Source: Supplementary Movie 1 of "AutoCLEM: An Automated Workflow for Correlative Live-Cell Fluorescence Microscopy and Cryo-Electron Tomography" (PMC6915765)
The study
The authors build a workflow that links live-cell fluorescence images of cells grown on EM grids to cryo-electron tomography of the same places, and test it on the early stages of HIV-1 infection.

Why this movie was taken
It is the live-imaging step, started right after virus was added to human umbilical vein endothelial cells (HUVEC) on a grid. Red is the CellMask Deep Red cell stain. Green is HIV-1 particles, VSV-G pseudotyped, produced with a GFP-Vpr plasmid and carrying the capsid mutation E45A, which makes the capsid hyper-stable. Confocal stacks cover 8 µm in depth at 1 µm spacing, shown as a single Imaris 3D view. Thin lines are software tracks of particles, coloured by time according to the bar at lower right; they are already drawn in the first frame. There are 11 frames, about 4 min apart (the methods say 5 min); the printed clock runs from 0 to about 40 min. Scale bar 5 µm.

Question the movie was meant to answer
How do individual virus particles move over time, on and away from the cell?

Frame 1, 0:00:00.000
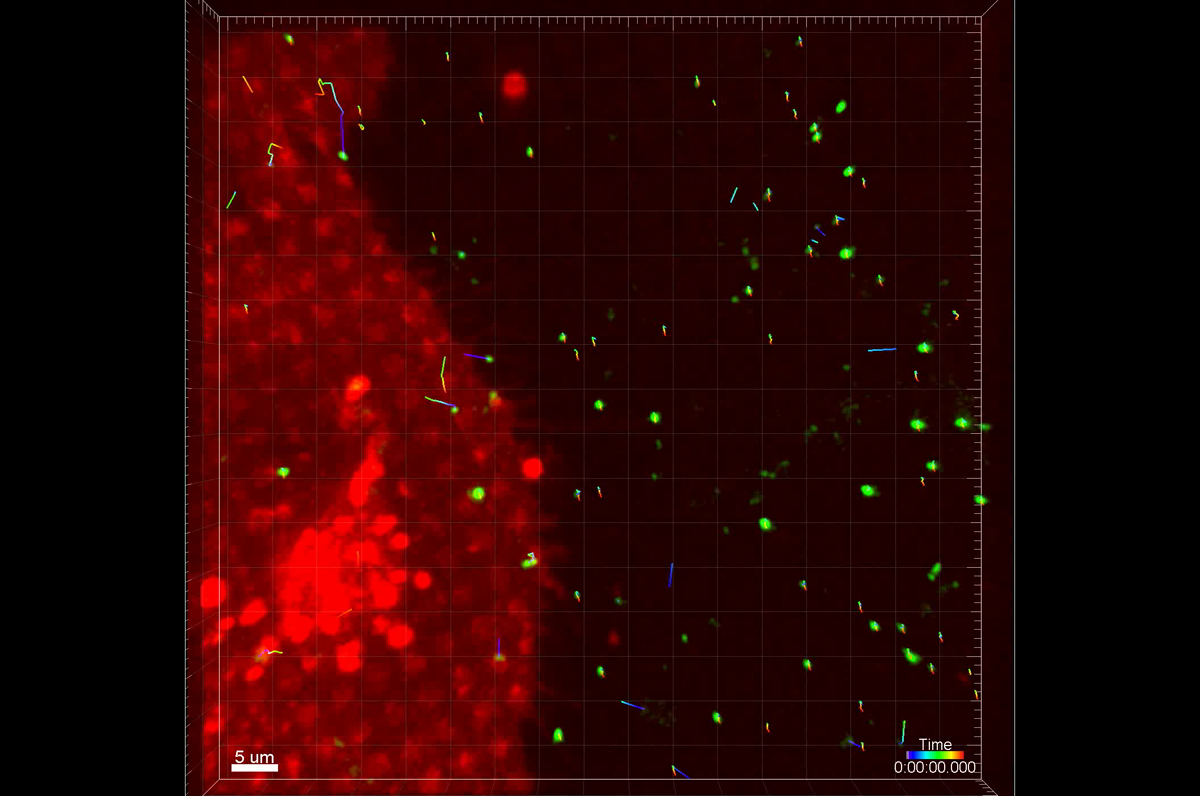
An endothelial cell is meeting HIV-1 particles at the start of infection. VSV-G on these particles normally binds LDL-receptor family proteins (PMC5847621); the cell endocytoses them, and endosomal acidification triggers fusion, releasing the capsid into the cytoplasm. Microtubule motors can carry endosomes, and later capsids, toward the nucleus. The E45A capsid resists disassembly, which should leave more intact cores to find by cryo-tomography. GFP-Vpr, packaged inside the virion, reports where particles are, but not by itself whether they have fused; in other cells it leaves the core gradually after fusion (PMC4625717).

At time zero the cell is spread thin, with fine projections along its free edge. CellMask is concentrated in a cluster of large round bodies deep in the cell, probably internalised membrane in endosomes or lysosomes near the nucleus. The fainter patches in the thin periphery repeat every 4 µm or so, like the holes of the support film, so they are probably membrane over holes rather than organelles. Most GFP-Vpr particles lie beyond the cell, presumably stuck to the grid film; fewer sit over the cell or at its margin, and this projected view cannot tell surface-bound from internalised ones. One faint, diffuse patch already overlies the cluster on the side away from the margin; very rapid uptake, virus above the cell or autofluorescence could explain it. The largest spots may be virion clumps.

The tracks preview later motion. Many off-cell particles share short, similarly oriented paths, suggesting common stage drift, whereas several over the cell have longer, bent paths, consistent with surface movement or vesicle transport. A few isolated straight tracks off the cell may be drifting virions or linking errors.

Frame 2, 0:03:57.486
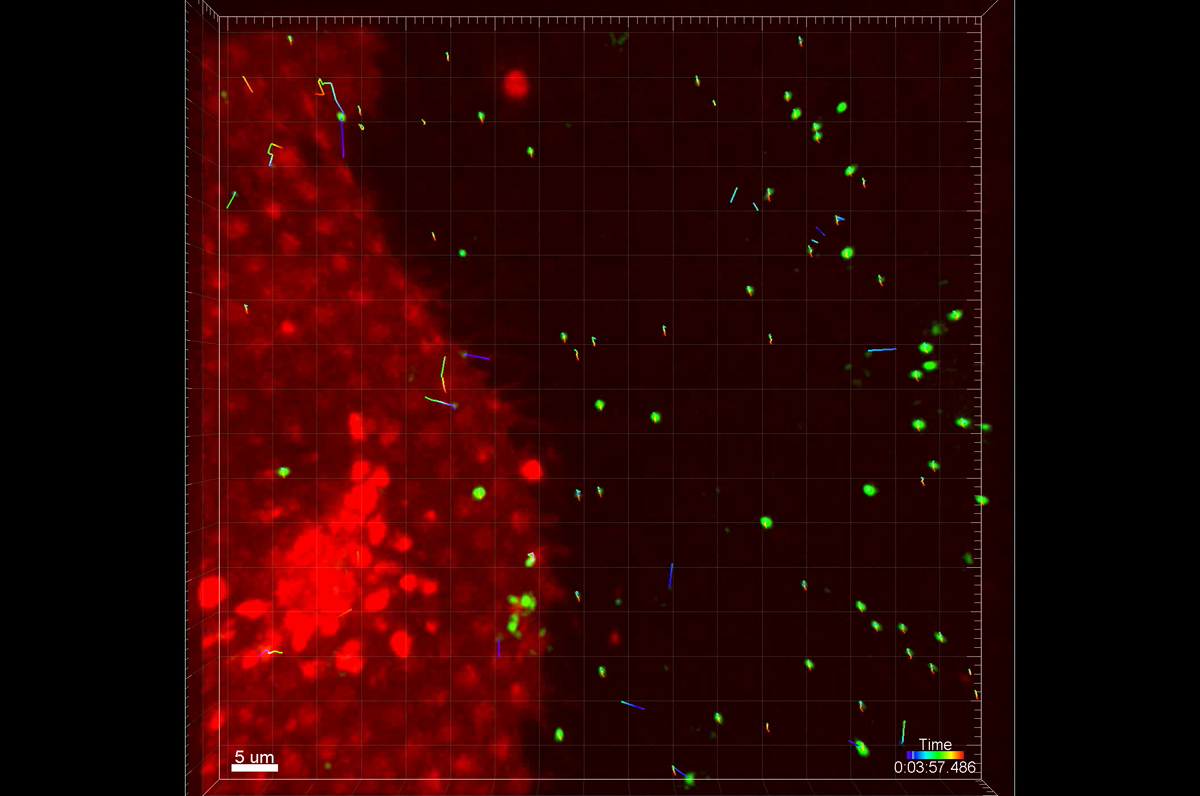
Virus is still being delivered to the cell and film. A loose cluster of GFP-Vpr particles now sits over the endothelial cell's margin where almost none was visible before. It probably landed from the medium as a virion clump, or moved into the imaged depth; new virus production would take many hours. New compact spots also appear on the film while many faint smears vanish, as expected if free virions are settling and others are diffusing away. Established film particles barely move, supporting attachment with slight shared drift.

At the cell, a particle near the upper margin travels about 4 µm, mostly along the edge, and a dimmer one at the margin moves nearly 3 µm inward. A second dim particle, about 6 µm from it and deeper in the cell, shifts only about half a micron. Two bright particles over the cell stay put, so contact alone does not produce transport. Surface drift and endosomal carriage both remain possible, since four-minute sampling hides pauses and fast runs.

The CellMask-rich bodies rearrange, with several shifting around the central cluster, consistent with active endosome or lysosome traffic. The faint GFP-Vpr patch over the cluster persists.

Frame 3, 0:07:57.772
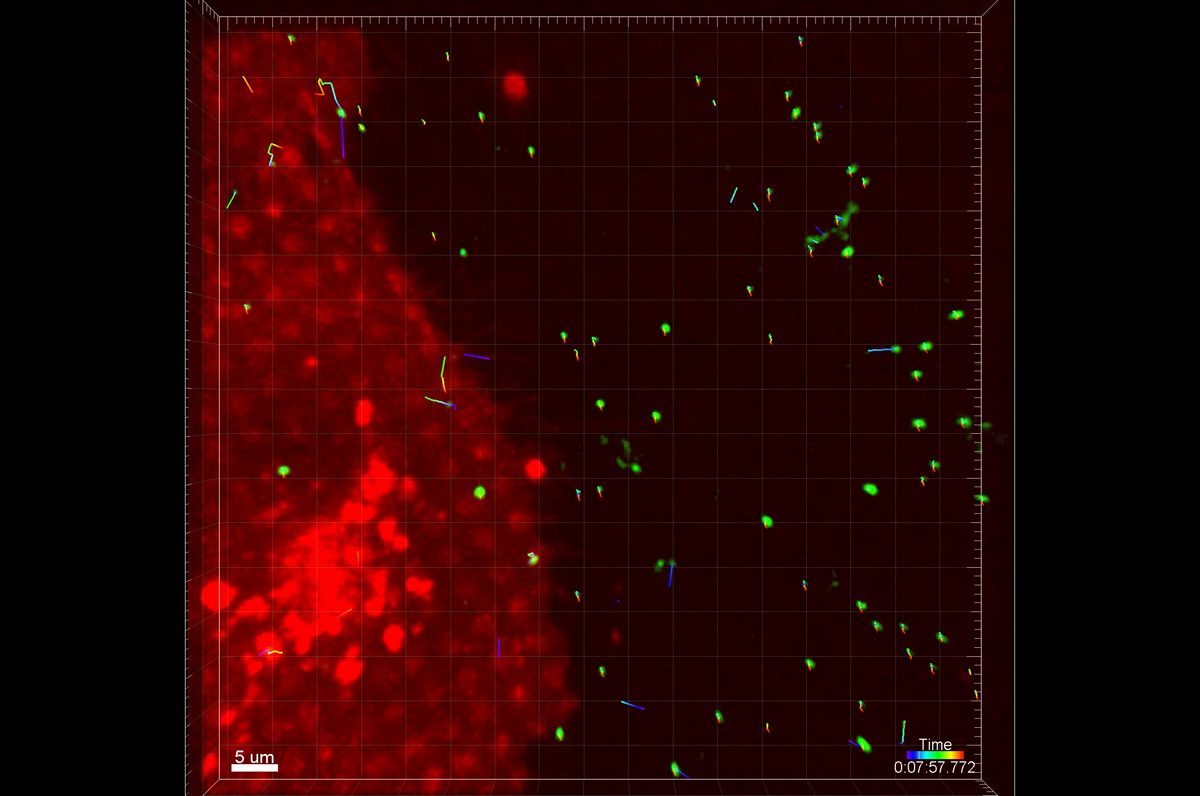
Most of the virus not yet attached is still diffusing past the cell. The GFP-Vpr cluster over the endothelial margin has vanished, so my earlier idea that it was a landed clump now looks doubtful. Similar loose chains appear over the film elsewhere, probably a few free virions or clumps caught at several positions as the confocal stepped through depth.

Stable capture continues: new compact spots appear on the film and a few over the cell, including near its upper margin, while some bright film spots leave, suggesting weak or reversible binding.

The upper-margin particle that moved 4 µm now barely shifts. The dim particle that moved inward from the margin has probably slowed to about 1 µm and faded, while the thin margin beside it withdraws roughly 3 µm; the second dim one creeps about 0.7 µm inward. Such uneven motion would fit surface drift with retracting membrane or intermittent vesicle transport. The bright particles over the cell stay put.

The cell's lower edge advances about 3 µm, and up to 4 to 5 µm in one stretch, probably by actin-driven protrusion, while its upper edge draws back slightly. CellMask-rich bodies keep regrouping; two beside the main cluster now touch, though projection cannot distinguish docking from overlap.

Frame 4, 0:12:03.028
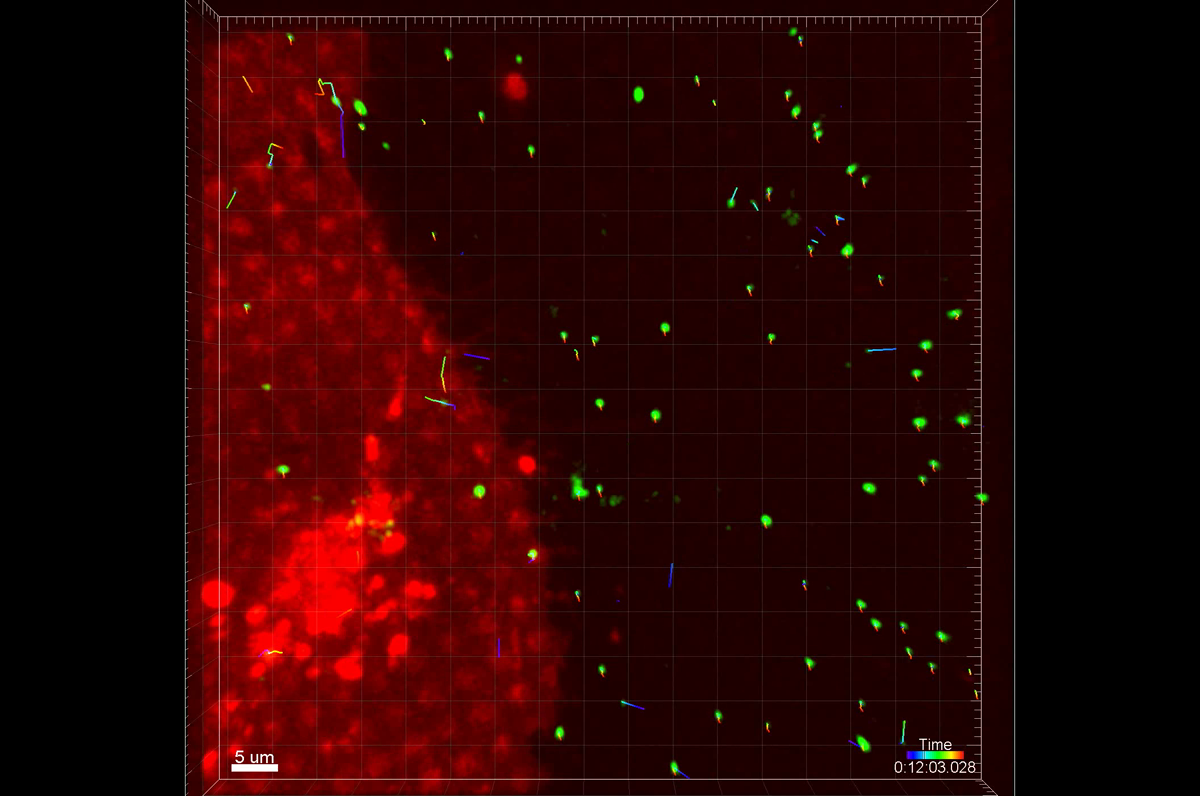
Virus delivery continues while the cell's own organelles move faster than most captured particles. GFP-Vpr spots suddenly appear over the upper end of the CellMask-rich cluster. Virions reaching perinuclear endosomes could look like this, but no particle was seen travelling from the margin to the cluster, and a similar loose group has appeared just off the cell. A clump diffusing above the cell and caught at several depths is therefore more likely; persistence would favour uptake. By that test the faint patch on the cluster's far side, visible since time zero, is the better candidate, but its early start also allows autofluorescence.

Stable capture also goes on, with new compact spots on the film and a bright one near the upper margin, while a few others leave. The upper-margin particle resumes moving, about 1.5 µm along the edge. The dim particle that came in from the margin moves under 1 µm and the second dim one about half a micron, while the bright particles over the cell stay put.

Elongated CellMask-rich bodies now line up from the cluster toward the margin, probably moving along microtubules. The lower edge retracts 2 to 3 µm in one stretch but advances 1 to 2 µm farther down, so protrusion and retraction alternate locally rather than spreading the cell evenly.

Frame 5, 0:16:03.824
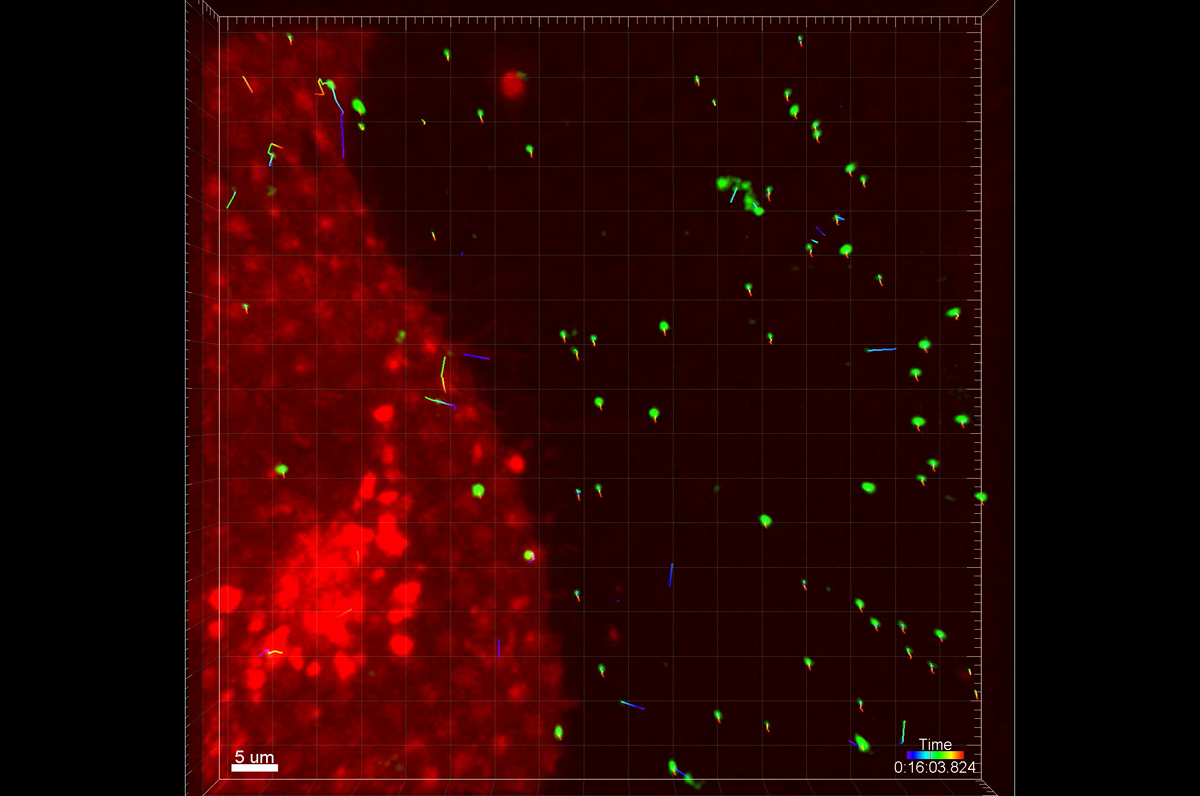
The virions that appeared over the perinuclear CellMask cluster were most likely passing above it, since that GFP-Vpr group is gone four minutes later. The loose group just off the cell has also disappeared, leaving only small discrete spots, while a brighter chain now appears over distant film. Virus is still circulating in the medium, and some capture is reversible: several compact spots have gone, including one over the cell.

Among tracked particles, the upper-margin one keeps going, nearly 2 µm along the edge, and a second one deeper in the cell shifts about 1 µm. The dim particle that came in from the margin has almost stopped, about 4.5 µm from where it began, while the other dim one creeps about 0.8 µm inward; the bright ones stay put. Two consecutive steps the same way hint at directed motion in the upper-margin particle, though membrane flow or surface drift could also produce them.

CellMask-rich bodies separate into a clearer file extending from the cluster toward the upper margin, strengthening the case for microtubule-guided traffic. The round body at the cell's edge moves about 1 µm inward, probably carried by local margin retraction, while the cell's lower end pushes out 3 to 4 µm, probably by actin-driven protrusion.

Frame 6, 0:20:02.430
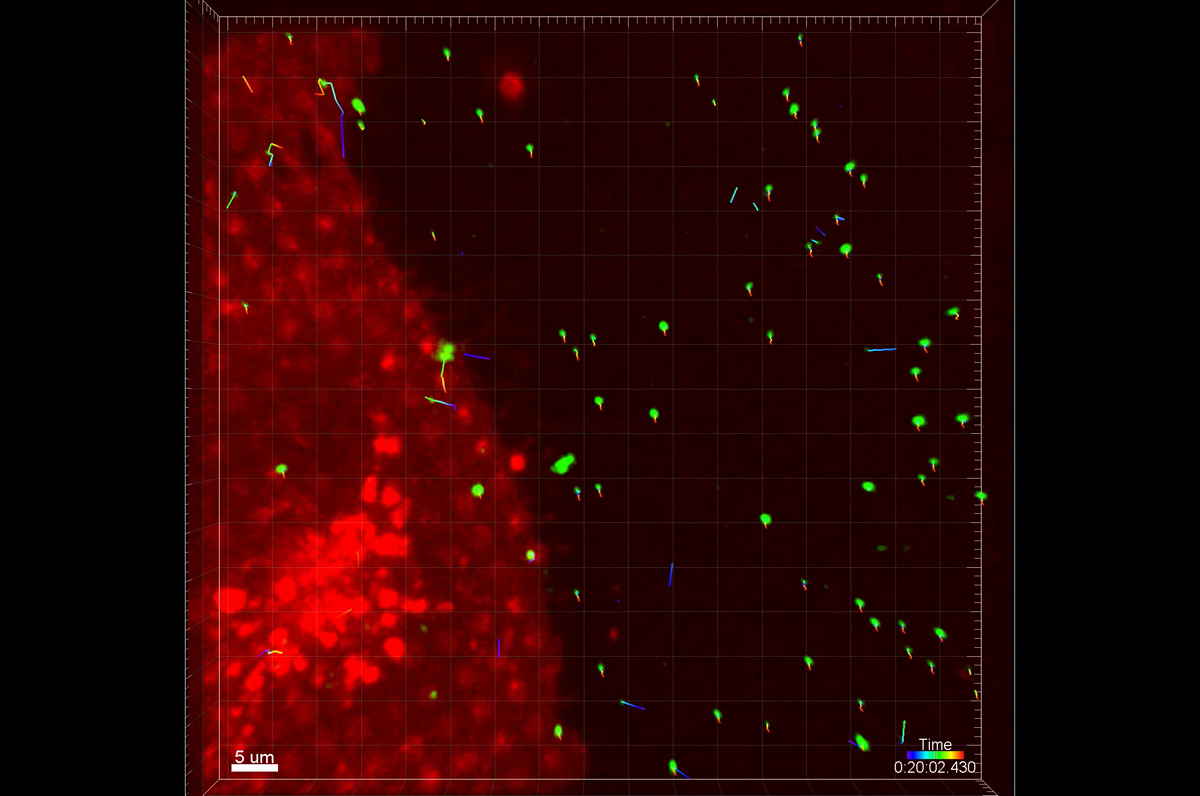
Virus is still arriving, and one delivery may include real capture. A diffuse GFP-Vpr group now sits on the endothelial cell's margin, near the dim inward-moving particle. It lies where a track begins and then runs about 4 µm, so one virion here probably stays. But the other dim particle, which came in from the margin earlier, had parked within about half a micron of this spot, so the track may follow that older particle rather than a new arrival. A larger, untracked clump just off the cell may only be passing; the chain over distant film has gone, as expected for unbound virus. Faint spots near the perinuclear cluster cannot yet be called uptake.

Captured particles are slow: the upper-margin one shifts under 1 µm and dims, the inward-moving one creeps about half a micron, and the bright ones stay put. GFP-Vpr loss or a depth change could explain the dimming; bleaching is less likely, since film particles hold their brightness.

The cell's lower end pushes out another 2 to 3 µm. CellMask-rich bodies remain livelier. The file's outermost body seems to come back about 3 µm against its neighbour, while another short file extends sideways from the cluster, suggesting traffic in both directions, probably on microtubules.

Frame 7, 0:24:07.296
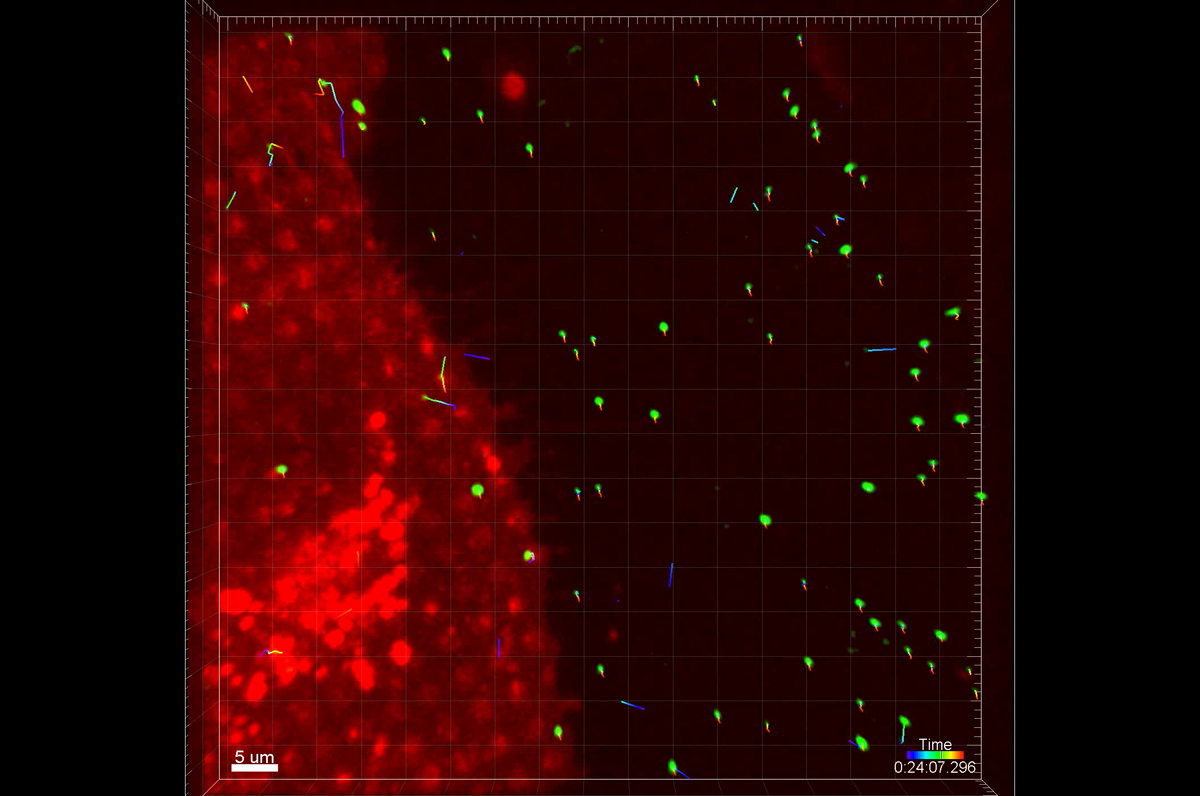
Capture at the margin turned out to be only partial. Most of the diffuse GFP-Vpr group is gone, but a dim particle now lies about 2 µm farther on along the track that began there. Either one virion was retained while the rest passed by, or the dim particle already parked at this site has moved on. The clump just off the cell and the faint spots near the perinuclear cluster have also disappeared, so those spots give no evidence of uptake. The dim inward-moving particle advances nearly 1 µm, the upper-margin one barely shifts and the bright ones stay put. A few compact spots appear on the film, so capture continues there.

The cell's upper margin pushes out by 2 to 3 µm around the captured particles, probably by actin-driven protrusion, while its lower end draws back by 1 to 2 µm.

CellMask-rich bodies again travel further. The outermost one moves about 2.5 µm back out, as expected for bidirectional, probably microtubule-based traffic, while the sideways file is drawn into the cluster. What looks like the round edge body now lies nearly 3 µm inward although the nearby margin holds, so margin retraction alone, my earlier explanation, looks insufficient; active transport is more likely.

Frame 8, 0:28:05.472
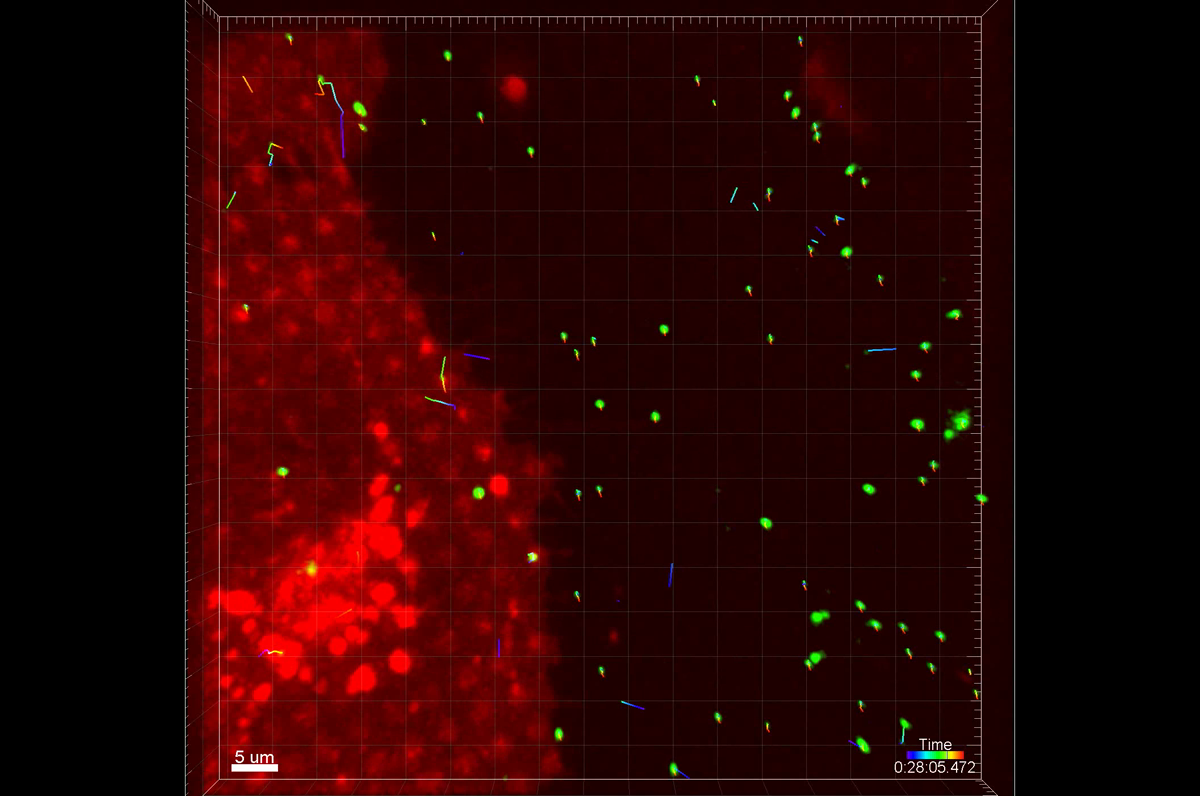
The cell keeps remodelling its edge while free virus still passes over it. The margin beside the round edge body pushes out a broad lobe by about 3 to 4 µm, probably actin-driven, but draws back nearer the cell's lower end. A faint CellMask sheet also extends at the far edge of the film, perhaps a neighbouring cell.

A GFP-Vpr spot now overlies the perinuclear cluster and a dimmer one lies beside its file. No inward path links them to the margin, and new clumps appear over the film at the same time, so passing virions remain a better guess than uptake.

The dim inward-moving particle is no longer visible where its track ends. Detachment, a depth change or fusion releasing GFP-Vpr could explain that. It had not faded beforehand, whereas released Vpr usually leaves single cores over several minutes or longer (PMC4625717), and film particles keep their brightness, so gradual Vpr loss and bleaching are the weaker explanations. Other tracked particles barely shift.

The CellMask cluster loosens, its sideways arm separating into round bodies. Near the margin, a large body now sits beside a captured particle, probably one that moved about 2 µm and swelled or merged; contact in projection does not show the virion is inside it.

